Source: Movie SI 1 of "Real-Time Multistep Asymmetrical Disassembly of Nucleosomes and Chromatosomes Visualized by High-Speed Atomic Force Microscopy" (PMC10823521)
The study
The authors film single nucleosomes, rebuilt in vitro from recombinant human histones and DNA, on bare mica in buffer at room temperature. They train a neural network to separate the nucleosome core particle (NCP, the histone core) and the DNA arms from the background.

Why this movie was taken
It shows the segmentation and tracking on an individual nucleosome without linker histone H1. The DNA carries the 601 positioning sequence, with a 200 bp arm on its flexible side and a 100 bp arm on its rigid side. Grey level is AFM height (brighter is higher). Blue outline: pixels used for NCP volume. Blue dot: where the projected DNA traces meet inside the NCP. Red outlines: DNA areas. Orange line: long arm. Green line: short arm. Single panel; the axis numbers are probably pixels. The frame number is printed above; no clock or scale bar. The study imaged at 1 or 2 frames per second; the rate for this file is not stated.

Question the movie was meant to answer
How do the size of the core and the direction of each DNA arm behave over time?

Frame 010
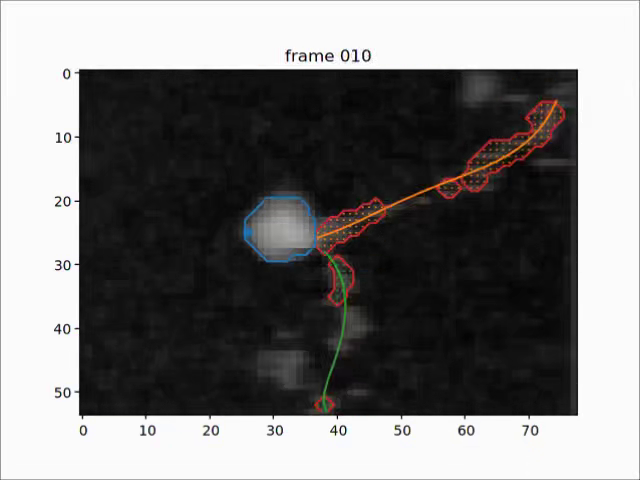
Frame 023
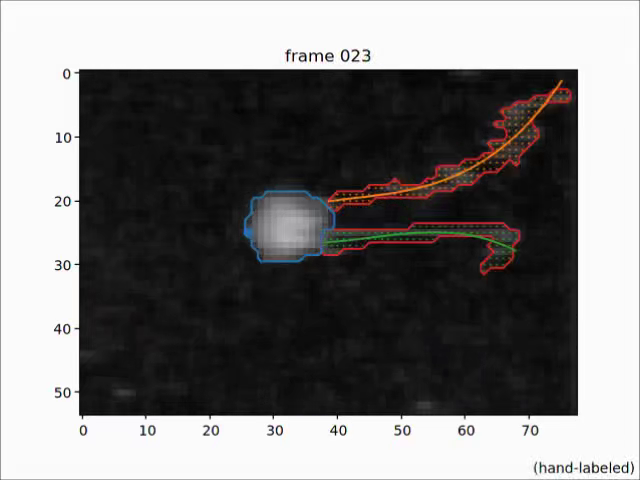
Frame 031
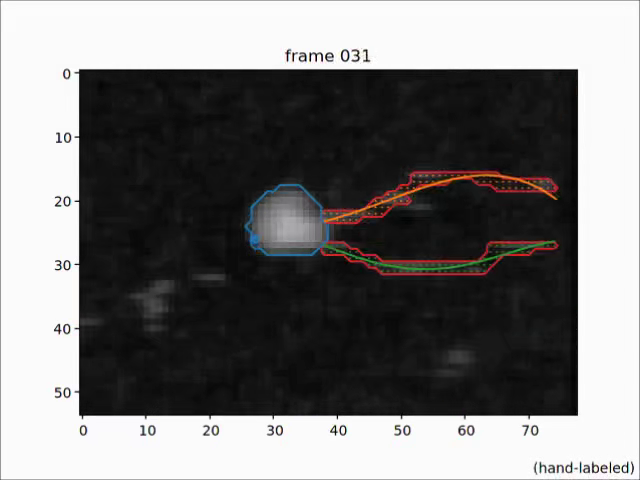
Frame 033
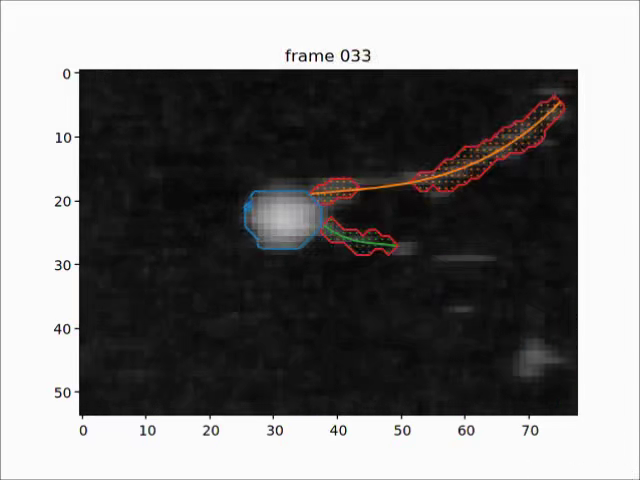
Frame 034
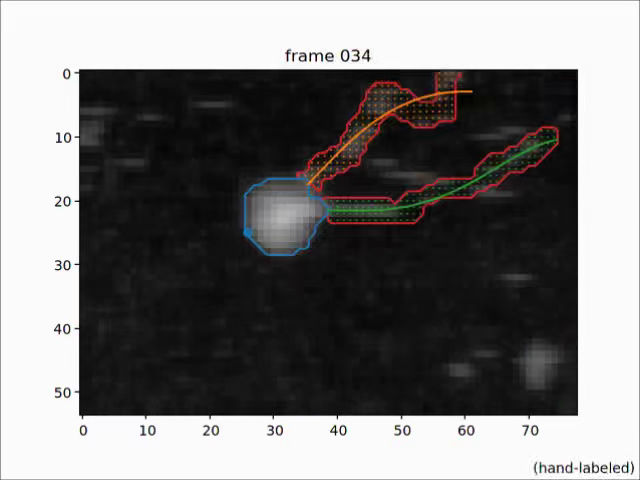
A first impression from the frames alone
The nucleosome disassembles in two abrupt, lasting steps with a long stable intermediate between them. Seen: the core holds about 5 nm within about 1% through 009, falls in one frame to about 3.7 nm and about 70% volume, stays there about 30 frames, then falls to about 2.6-2.7 nm and a little under half the volume over 040-041. Established: octamers lose H2A-H2B dimers before H3-H4, and hexasomes are known intermediates. Inference: octamer to hexasome to tetrasome, with the intermediate long-lived rather than a transient on the way down. Gradual unwrapping would give a sloping decline. The study itself discusses dimer loss, so the unusual value here is the whole sequence, with dwell times, in one unfixed molecule. Height cannot name the histones, and tip force may set the dwell times.

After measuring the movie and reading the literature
One nucleosome loses its histones in steps
A single nucleosome on mica shrinks in two quick, lasting steps with a roughly 15-second pause between them, which its authors had already plotted and explained as probable loss of the two H2A-H2B histone pairs one after the other.

In the one nucleosome filmed, the first reader saw correctly. The histone core stands about 5 nm high, drops within one frame between clock 009 and 010, holds a lower level for thirty frames, and drops again over 039-041. The colour bar of the unannotated version of the same molecule gives 4.98, 3.68 and 2.74 nm. My reconstruction of the annotated movie, with the overlay removed, gives summed-height levels of 1.00, 0.76 and 0.54, or 1.00, 0.73 and 0.50 with a threshold. A change-point search told nothing about timing put the height breaks at 10 and 40, and three flat levels fit far better than a line or cubic. Background did not shift and pixels were not clipped. Some measurements are less tidy: the second drop takes two to three frames, the pause is noisier than the start with one frame back at 4.5 nm, and summed height sags slightly just before step one.

What left the core is untested: no histone was labelled. Octamer, hexasome, tetrasome is the likeliest reading. The short arm lengthens at each stage, a purified hexasome starts at the middle volume, and one formaldehyde-fixed particle keeps its volume. Against it, the one DMS-fixed core sank from 4.68 to 3.59 nm and largely recovered, so a drop of over a nanometre need not mean a lost histone. Published volumes of the three species overlap, this molecule's final level (about 250 nm3) is below the published tetrasome mean, and the long arm does not lengthen at the second step. None of the four opened movies of other molecules gave me a clean two-step trace, though I followed only the frame maximum. Tip or surface may also shorten the dwell times, a point a reviewer raised and the authors partly concede; FRET finds a far slower second loss.

None of this is new. The movie is the nucleosome of Figure 1A. Figure 1B plots its full volume trace under a bar labelled nucleosome, hexasome, tetrasome, disome and DNA, with steps at about 5 and 20 seconds, which at two frames per second are clock 010 and 040. The text assigns them to the two dimers in turn, and four more nucleosomes, five aligned transitions and lifetime distributions follow. The 15-second pause sits inside the published range of about 5 to 55 seconds for 13 purified hexasomes, so the 'long' intermediate is typical. The observation is real, its explanation is likely, and it is the paper's central result.

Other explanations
1. Flattening, tilt or core rearrangement without histone loss (about 15% for at least one step). For: the DMS core loses over 1 nm and largely recovers; the formaldehyde movie's frame maximum also falls for about 40 frames and recovers. Against: here the falls never recover apart from single frame 019, summed height falls as well, and the formaldehyde volume plot is near constant except for a brief dip.
2. Gradual unwrapping alone: under 5% as sole cause of the levels; three levels beat a slope by about 90-100 BIC units. Unwrapping together with dimer loss is expected.
3. Feedback, tip change or display artefact: under 5%. Background constant, no clipping, arm brightness unchanged at step one. Less well tested at step two.
4. Tip or surface catalysis setting the dwell times: not excluded, compatible with the main explanation, untestable here. A reviewer raised it; the authors answer with half-speed scans, neighbours with different lifetimes and cross-linked controls, and concede some influence. FRET puts loss of the second dimer at >10,000 s, much slower than 15 s, which keeps this rival open.
5. Segmentation error: excluded for the steps; a fixed-radius measure that ignores the blue outline breaks at the same frames.

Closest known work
PMC10823521 (source, opened): same molecule, steps, dwell times and interpretation. Nothing is left as new beyond an independent re-measurement.
PMC6219519 (High precision FRET, 2018; opened by passages): same order, first H2A-H2B then second, through a hexasome; first loss <300 s at 400 mM NaCl, second >10,000 s. Differs: FRET, salt-driven, no height imaging, far longer-lived hexasome.
PMC9388122 (optical tweezers plus FRET, PNAS 2022; abstract only): asymmetric unwrapping and disassembly into hexasomes and tetrasomes under force; not AFM.
Earlier time-lapse AFM of nucleosome dissociation (Shlyakhtenko 2009, Miyagi 2011, Katan 2015) was seen only as cited in the source and its SI; not opened.

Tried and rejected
Area inside the blue outline as a measure: rejected, outline recovery failed in many frames. First colour-bar reading of si_007 used the wrong columns and gave no usable trace; repeated with correct columns. Saturation, background jump and gradual decline tested and rejected. A bright spot at lower right around clock 034-040 was considered as a departing dimer; it is present before the second drop completes and similar spots come and go, so it is not evidence of ejection. Not done: per-molecule tracking in si_008, volume measurement in si_009, si_013 and si_014 (frame-maximum height only; si_013 and si_009 left in bar-row units).

